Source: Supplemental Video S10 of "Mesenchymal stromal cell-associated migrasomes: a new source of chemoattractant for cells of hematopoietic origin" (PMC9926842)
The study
The authors culture primary human bone marrow mesenchymal stromal cells (MSCs) and examine their migrasomes, vesicle-filled structures up to about 3 µm across that form on retraction fibers, the thin threads left when a cell moves or pulls back its membrane. They also add blood-forming or leukemic cells to the same dishes.

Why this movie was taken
It belongs to the co-culture experiments. Sub-confluent MSCs were grown for 24 h on fibronectin-coated glass, then KG-1a cells, a human acute myelogenous leukemia line, were added. No drug is mentioned for this movie. It is a single phase-contrast view with no fluorescent marker; white asterisks mark migrasomes of interest. The printed clock is in minutes, from 0 to 210. The methods give 15-min intervals, but 22 frames over 210 min would mean about 10 min, so the interval is unsure. Scale bar 10 µm.

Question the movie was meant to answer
How do KG-1a cells behave around MSC-associated migrasomes, and what becomes of the marked migrasomes?

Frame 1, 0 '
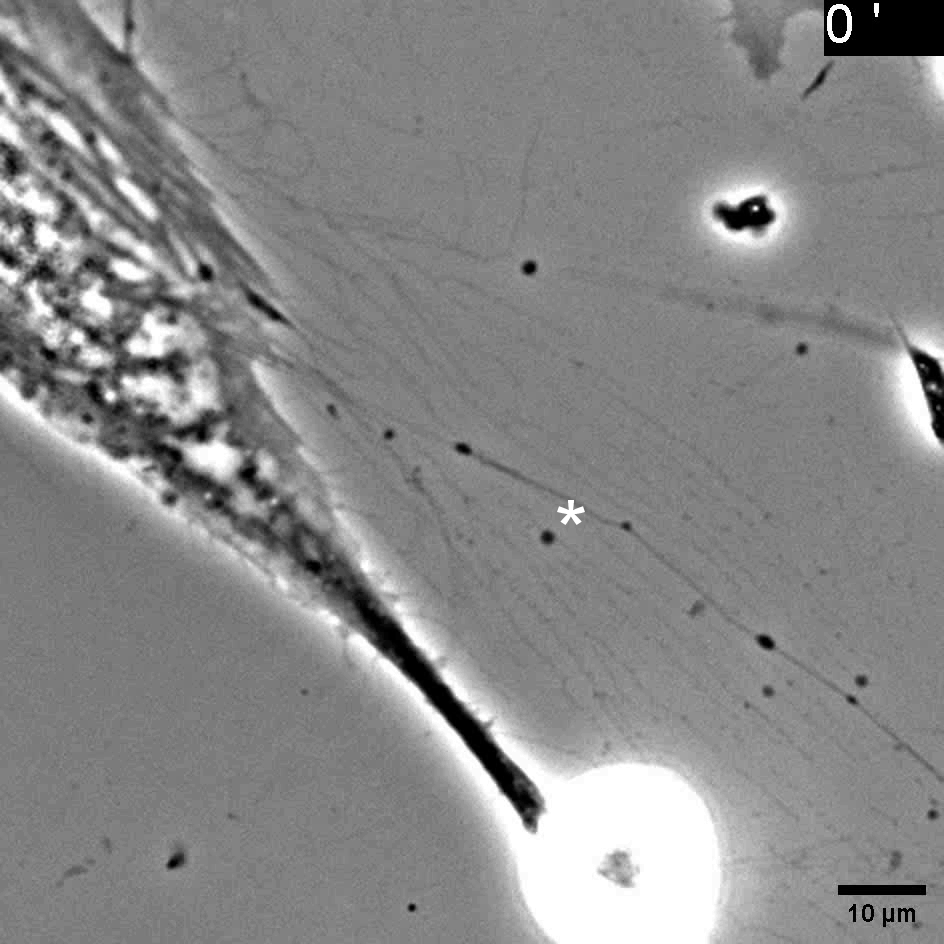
A mesenchymal stromal cell is resting on fibronectin after withdrawing part of its edge, leaving its membrane behind as a fan of retraction fibers across the substrate. As such a cell pulls back, integrin adhesions hold thin membrane tubes to the matrix. Work in other cells shows that these tubes can swell locally into migrasomes, where tetraspanin- and cholesterol-rich membrane stabilises the bulge [PMC9950420] and cytoplasm and small vesicles collect inside.

Here the stromal cell has a thick, granular body tapering into a dense process, probably a tail under tension. Beside it, compact phase-dark bodies about 1–2 µm wide dot the fiber field, and one straighter, thicker thread carries several swellings, as expected of migrasomes on a taut tether. The marked body, about 1.5 µm across, lies just off that thread. Its own fiber is not clear, so it may sit on a very fine one or already be detached.

The rounded, strongly refractile cell overlying the process is probably a KG-1a leukemia cell, which is weakly adherent; its halo hides where the process continues. No leukemic cell is touching the marked migrasome yet. The experiment asks whether these cells seek out, pull on, or take up such structures, or simply pass them; one frame cannot show motion or uptake.

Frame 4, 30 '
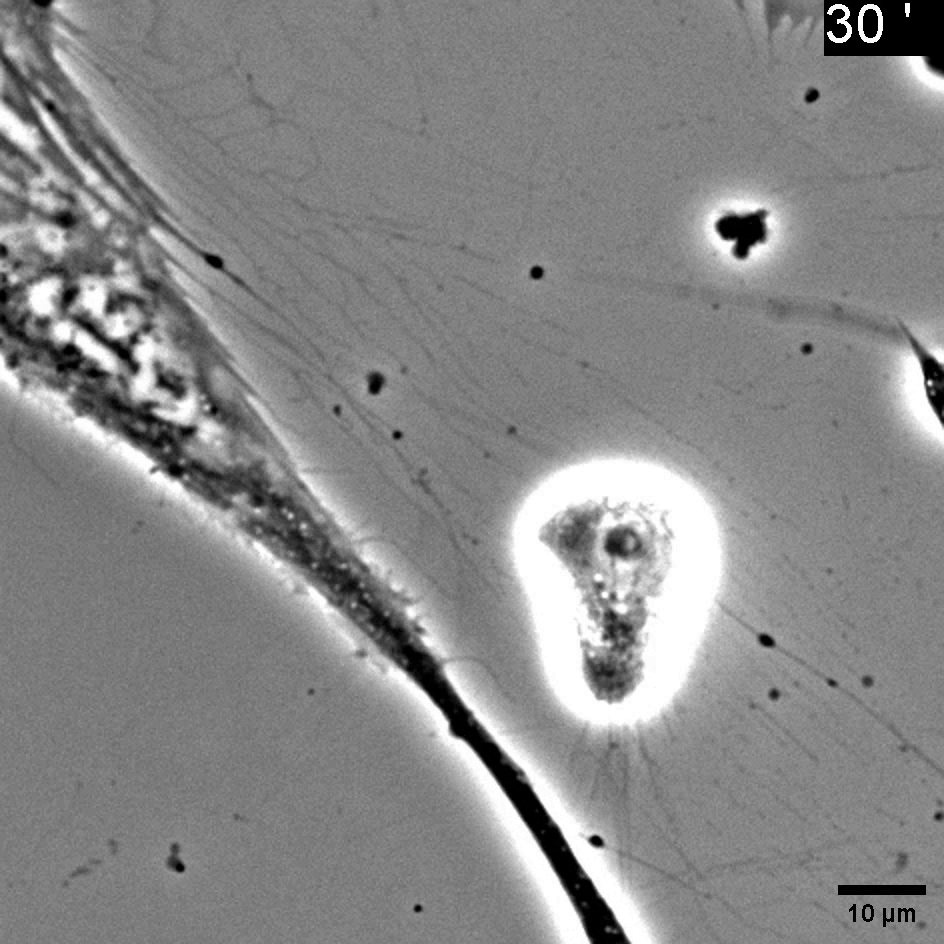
The leukemic cell has polarised and crawled onto the marked migrasome. It spread from its rounded state into a broad, ruffling front and narrow rear, then advanced roughly 30 µm in 30 min, about 1 µm/min, as expected of actin-driven leading-edge protrusion with rear contraction. Fine threads now trail from its rear, probably its own retraction fibers. The migrasome stayed in place until the front reached it; now the cell and its halo cover that spot, so it may be underneath, displaced or taken up. The round body inside the front was there before contact, so it is not the captured migrasome. One direct approach cannot distinguish attraction from chance.

The stromal cell's edge is drawing back, and a swelling on the thick thread has slid about 12 µm toward it while another farther out stayed fixed, suggesting uneven anchorage. At 20 min a new round body about 1.4 µm wide appears beside the sliding swelling, where none lay at 0 or 10 min, and at 30 min the two overlap. It could have come along a neighbouring thread or settled from the medium; no path is seen.

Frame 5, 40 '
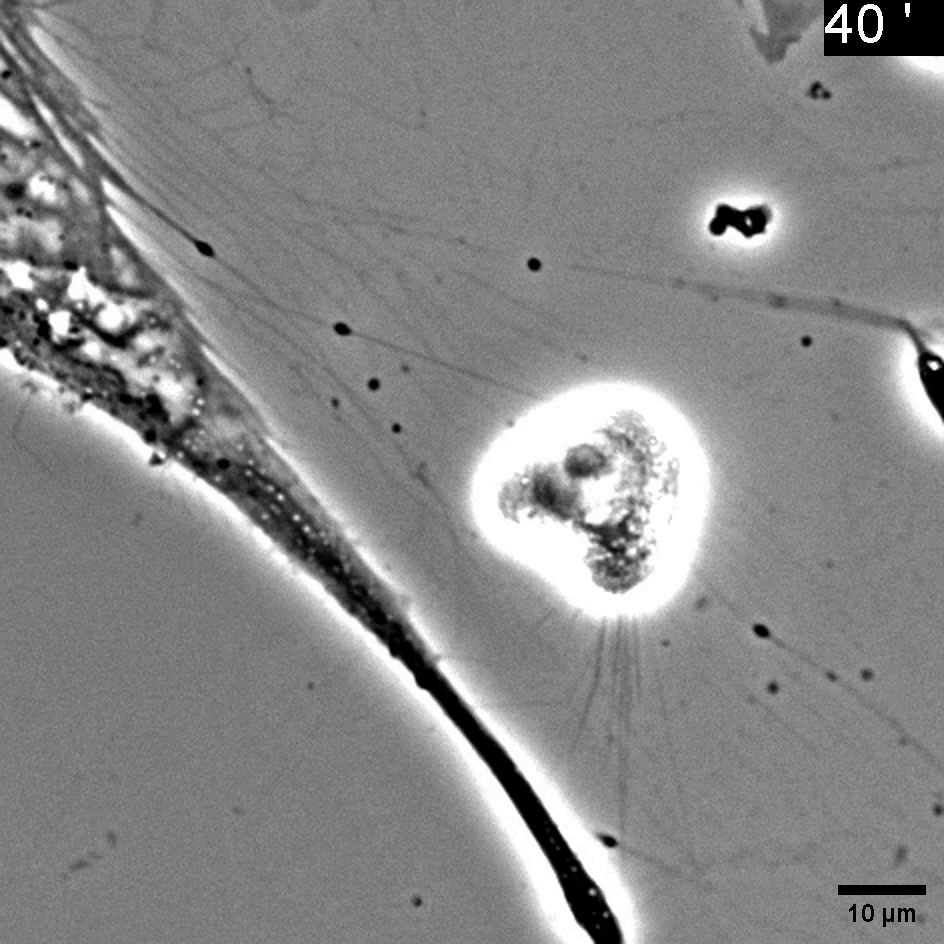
The leukemic cell keeps crawling past the marked spot and is probably dragging the stromal cell's main retraction fiber with it. Its rear has advanced about 11 µm in 10 min, near its earlier speed, while the front has divided into two lobes, one toward the stromal cell. Competing actin-rich protrusions commonly let such a cell sample directions before committing. Its own retraction fibers have lengthened behind the rear.

The thick stromal fiber now bends off its former line and runs into the cell's halo. Its swelling has moved about 7 µm clear of the round body it overlapped at 30 min, while that body stays where it first appeared at 20 min. The two were thus separate structures, the body held to the substrate and the swelling carried by its fiber. Sideways bending favours pulling or pushing by the leukemic cell over stromal retraction alone, though the contact is hidden. The marked migrasome's site is still under the cell and its halo, so uptake remains unproven.

The stromal process is also being drawn toward its cell body: a bump along it has shifted about 6 µm.

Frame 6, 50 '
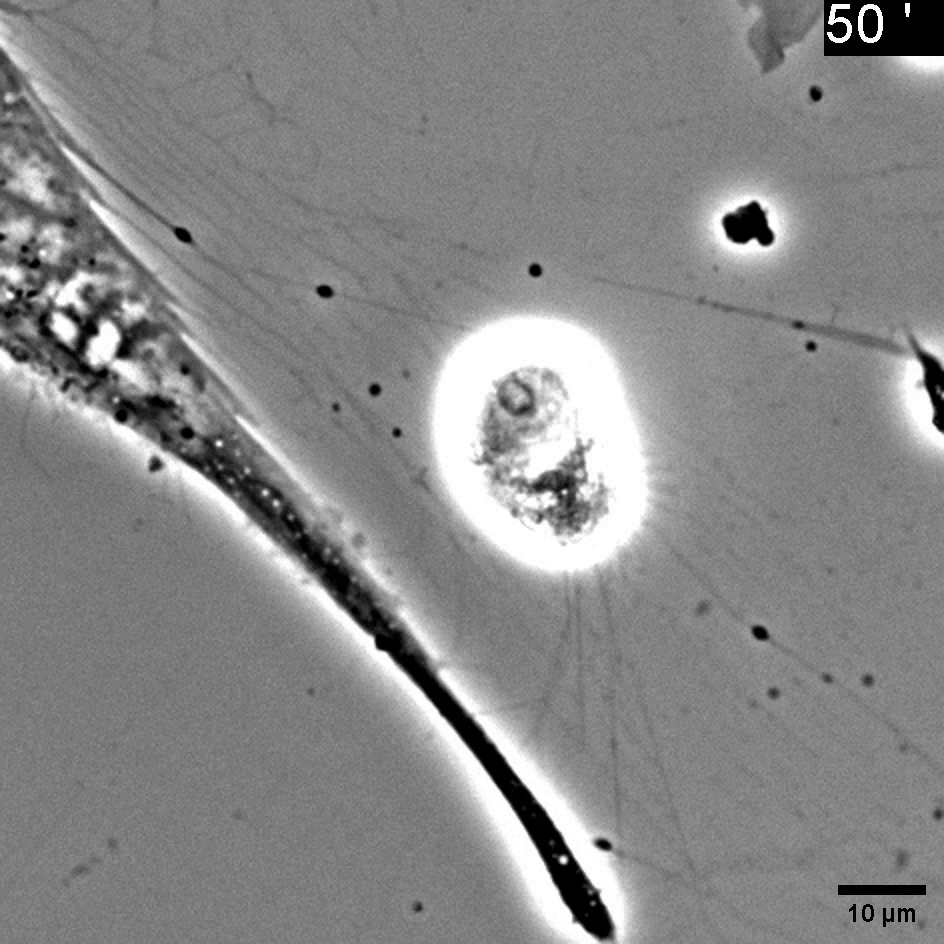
The leukemic cell has pulled its competing lobes into one compact front and turned along the stromal cell's main fiber, its centre advancing about 8 µm in 10 min, near its earlier speed. Its rear still retracts, leaving a fresh fringe of short threads, as rear contraction against lingering adhesions would.

The fiber bends further, staying with the leukemic cell. Its two stromal-side swellings shift about 3 and 5 µm but keep nearly the same spacing, while the swelling beyond the cell and nearby off-fiber bodies stay put. This strengthens the case for dragging: the intervening segment seems free of the substrate, while the far portion is anchored. The nearer body's immobility also supports its earlier separation from the moving swelling. The marked migrasome is still unidentifiable, so its fate is open.

The stromal tail's end has drawn into view, and the bump on it moved another 6 µm toward the cell body. The tail has probably released its adhesions, so stromal retraction may add to the fiber's movement.

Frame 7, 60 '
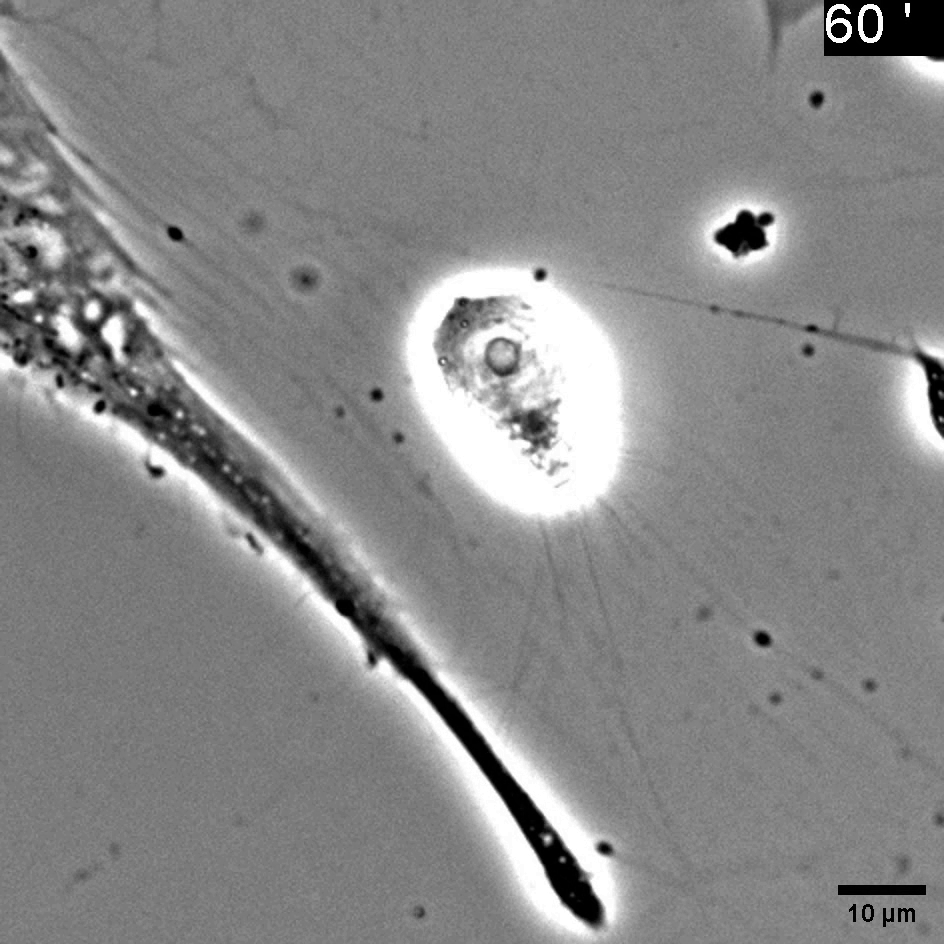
The leukemic cell is still crawling and has now uncovered the first marked migrasome's site, which is bare. The spot lies about 2–3 µm outside the halo, where a similar body would still show, so the migrasome was moved, taken up or destroyed during the 20-min encounter; the halo hid which. The cell's centre advances about 7 µm in 10 min. The front has spread thinner while the rear tapers, the polarity expected when protrusion leads and contraction follows.

The cell has probably loosened the stromal retraction fiber ahead of it. The inner swelling on the stromal side shifts about 3 µm toward the stromal cell and blurs, while nearby bodies stay much sharper, so it has probably risen off the glass. Its spacing from the outer swelling shrinks by nearly 2 µm, and the thread between them is no longer visible. Slackening, lifting or breakage could each explain this. A second blurred body has appeared nearby, its origin unknown.

The leukemic front also reaches another small body without visibly moving it. Small bodies show at the thinned front, but could be its own granules.

The stromal tail keeps shortening. A neighbouring cell's beaded fiber, blurred in earlier frames, has come into sharp focus and points toward the leukemic cell, so it probably lies closer to the glass, perhaps drawn taut by that cell.

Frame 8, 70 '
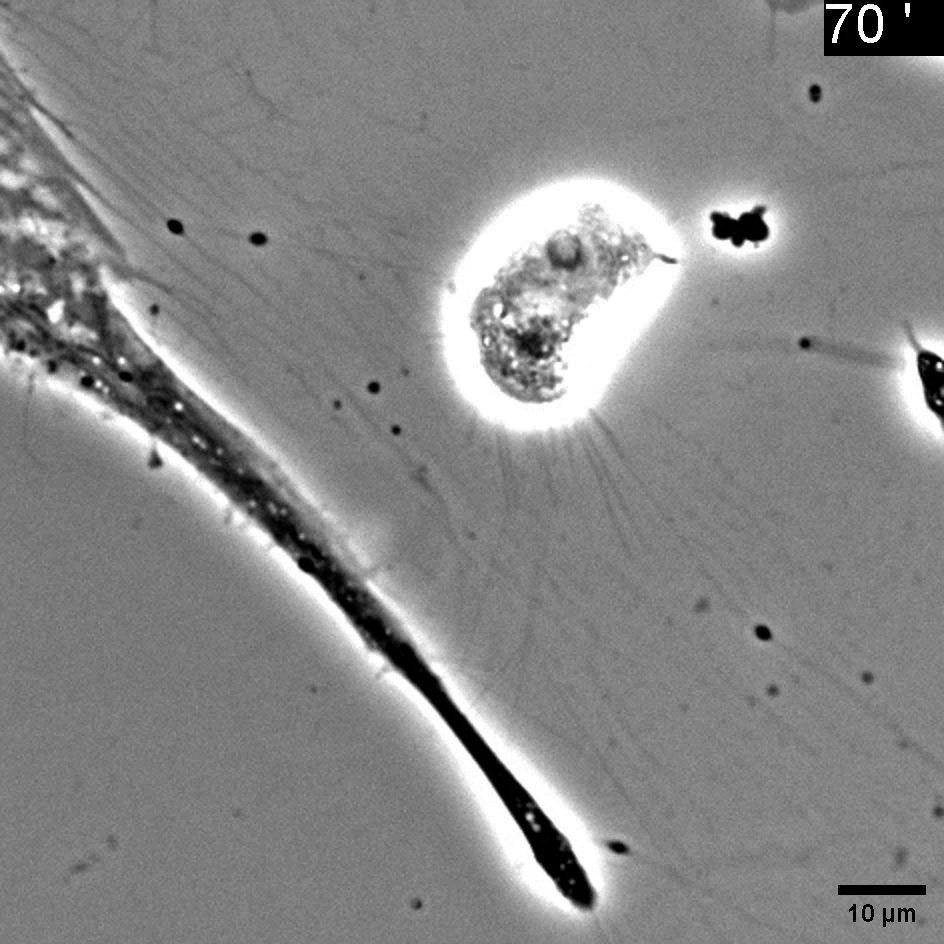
The leukemic cell has changed direction, leaving its course along the stromal fiber for one away from the stromal cell and turned toward the neighbouring cell's side. Its centre moves about 10–11 µm, still near 1 µm/min. It spreads into a curved shape while its rear retracts about 9 µm, leaving a fresh fan of threads. The first marked migrasome's site is now well clear of the cell and stays bare, with no matching body close by. The cell covers the small body its front had reached, but engulfment cannot be told from overlap. The dark 3-µm rod at its leading corner could be a protrusion or captured thread.

The neighbour's beaded fiber is blurred again, as it was in earlier frames, and has shifted sideways, so it has probably lifted off the glass; nothing shows that it broke.

On the stromal side, one sharp body replaces the two blurred ones. If it is the inner swelling, it recoiled about 7 µm and resettled while the outer one stayed put, favouring release or breakage of the dragged segment. The bump on the stromal tail moves another 6 µm toward the cell body, but the tip only about 1–2 µm, so the tail is not shortening uniformly.

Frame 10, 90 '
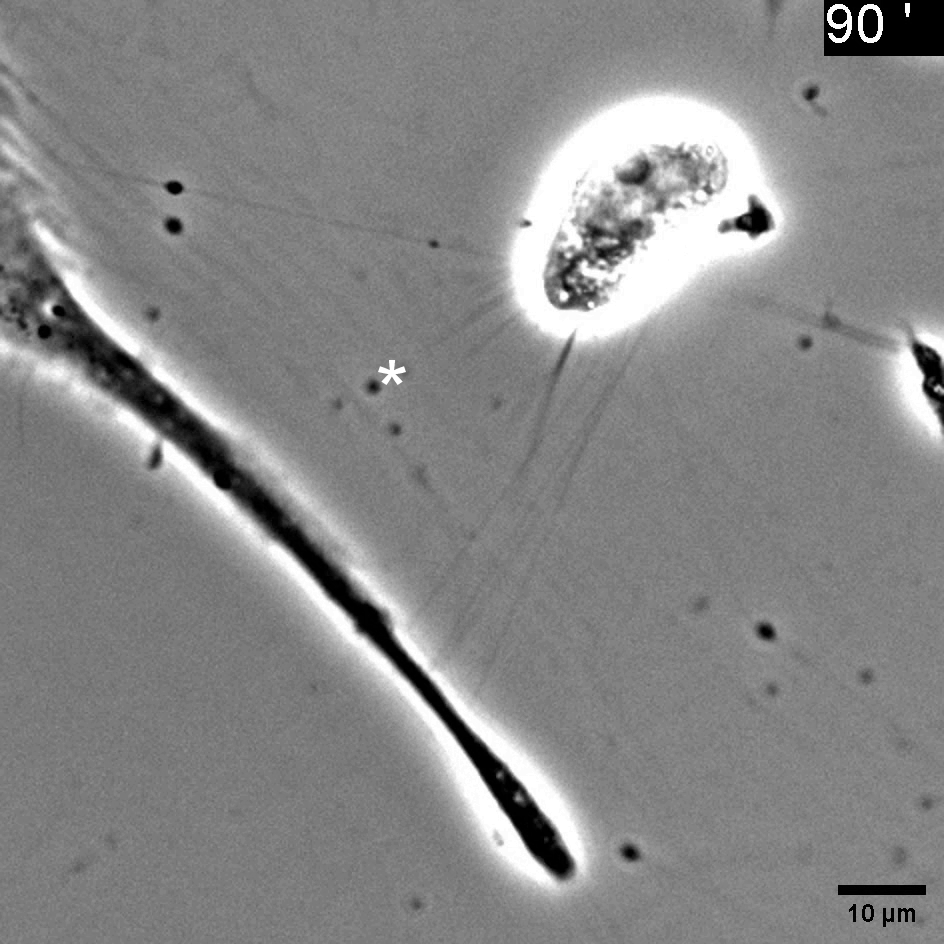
The leukemic cell, now tethered by stretched threads, is slowing as it meets a dark clump. Its centre moves about 10 µm in the first 10 min, then about 3 µm; drag from the threads or engagement with the clump could explain this. The clump, probably debris, has been changing shape since before any contact, so its compaction within the cell's halo need not be the cell's doing and does not show uptake. Behind the cell, retraction fibers gather into long bundles reaching the stromal tail.

A small dark body travels with its edge and may be adherent, while another body emerges where the cell had been, so being covered need not mean uptake. The newly asterisked migrasome, the round body that first appeared at 20 min, stays put without contact.

The inner stromal swelling probably slides 11 µm toward its cell, mostly late, along a straight thread that still reaches the leukemic cell. It draws level with the outer swelling, which does not move and so sits on another thread or is anchored. Stromal retraction explains this better than leukemic pulling: the cell body narrows and the tail bump moves 14 µm inward.

The neighbour's fiber again forms a blurred line toward the leukemic cell and carries its bead with it, so it appears lifted rather than broken.

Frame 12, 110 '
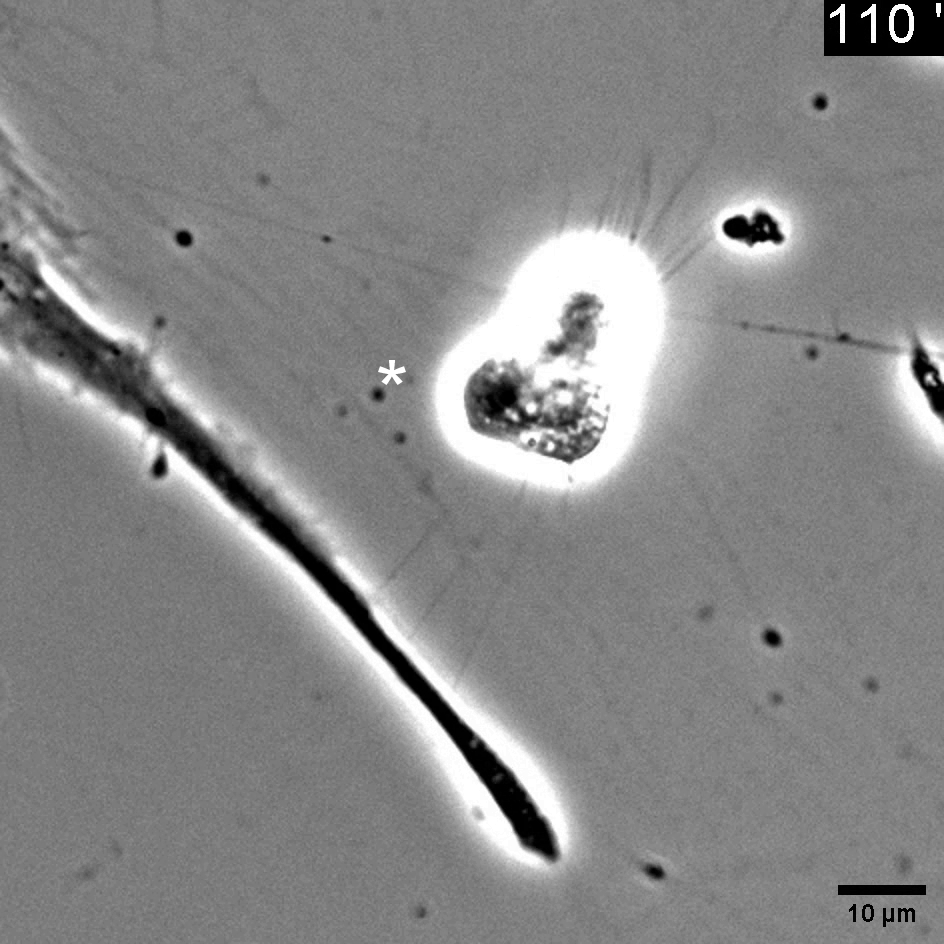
The leukemic cell has reversed polarity and is crawling back toward the stromal cell and marked migrasome, covering about 7 µm in the first 10 min and 12 µm in the next. It first elongates, then spreads a broad two-lobed front where its rear had been. The old front is now the rear, trailing a fresh fan of retraction fibers. Elastic recoil of its tethers may help, but the new lobes indicate active protrusion.

The cell leaves the clump in place, so it was not taken up. It has just covered a small body, and a larger dark spot lies inside a lobe. The cell has carried a round body of similar size, about 4 µm, since 10 min, so the spot is probably that same vacuole or organelle rather than new cargo. The marked migrasome remains stationary, about 6 µm from the halo.

The neighbour's beaded fiber is sharp again and has swung with the leukemic cell, supporting attachment. The inner stromal swelling slides another 9 µm toward its cell, then is lost from view, while the outer one stays put; a smaller bead on the sliding thread later shifts about 11 µm the same way. A dark spot in the tail moves 11 µm inward but the tip only 3–4 µm, again showing uneven retraction.

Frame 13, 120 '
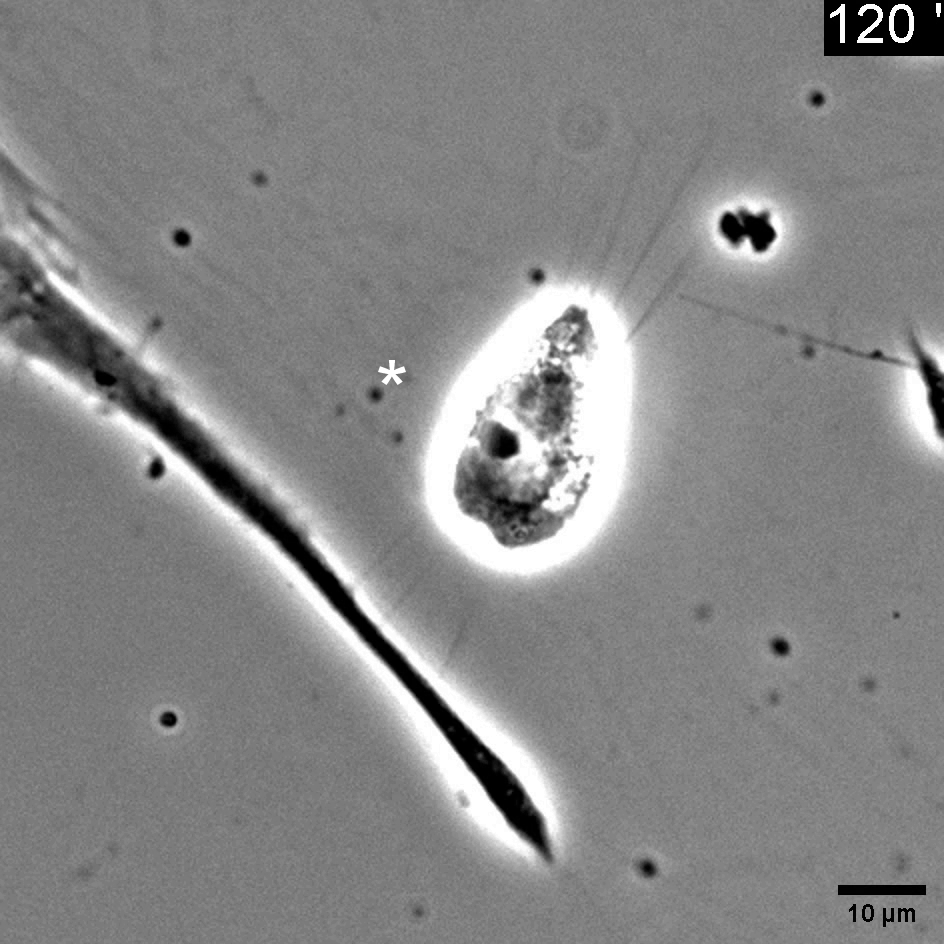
The leukemic cell has merged its two lobes into one front and is crawling past the marked migrasome toward the stromal tail. Its front gains about 10 µm while its rear retracts about 6 µm, stretching it into a teardrop. It moves over the retraction fibers it had left toward the tail, so it may be following them or being helped by their tension. The migrasome stays in place, still about 7 µm from the halo, which argues against attraction at this moment.

The dark spot moves with the cell, so it is probably internal. At the retracting rear a body about 1.6 µm wide reappears, unchanged and at its original place. It had been hidden since 70 min, so this cell can lie over a migrasome-like body for some 40 min without removing it.

The neighbour's fiber now ends short of the cell and has swung away from its path, suggesting it released or broke. The beaded stromal thread is also lost from view; release or lifting is possible. The stromal tail's dark spot moves another 7 µm inward, but the tip only about 1 µm.

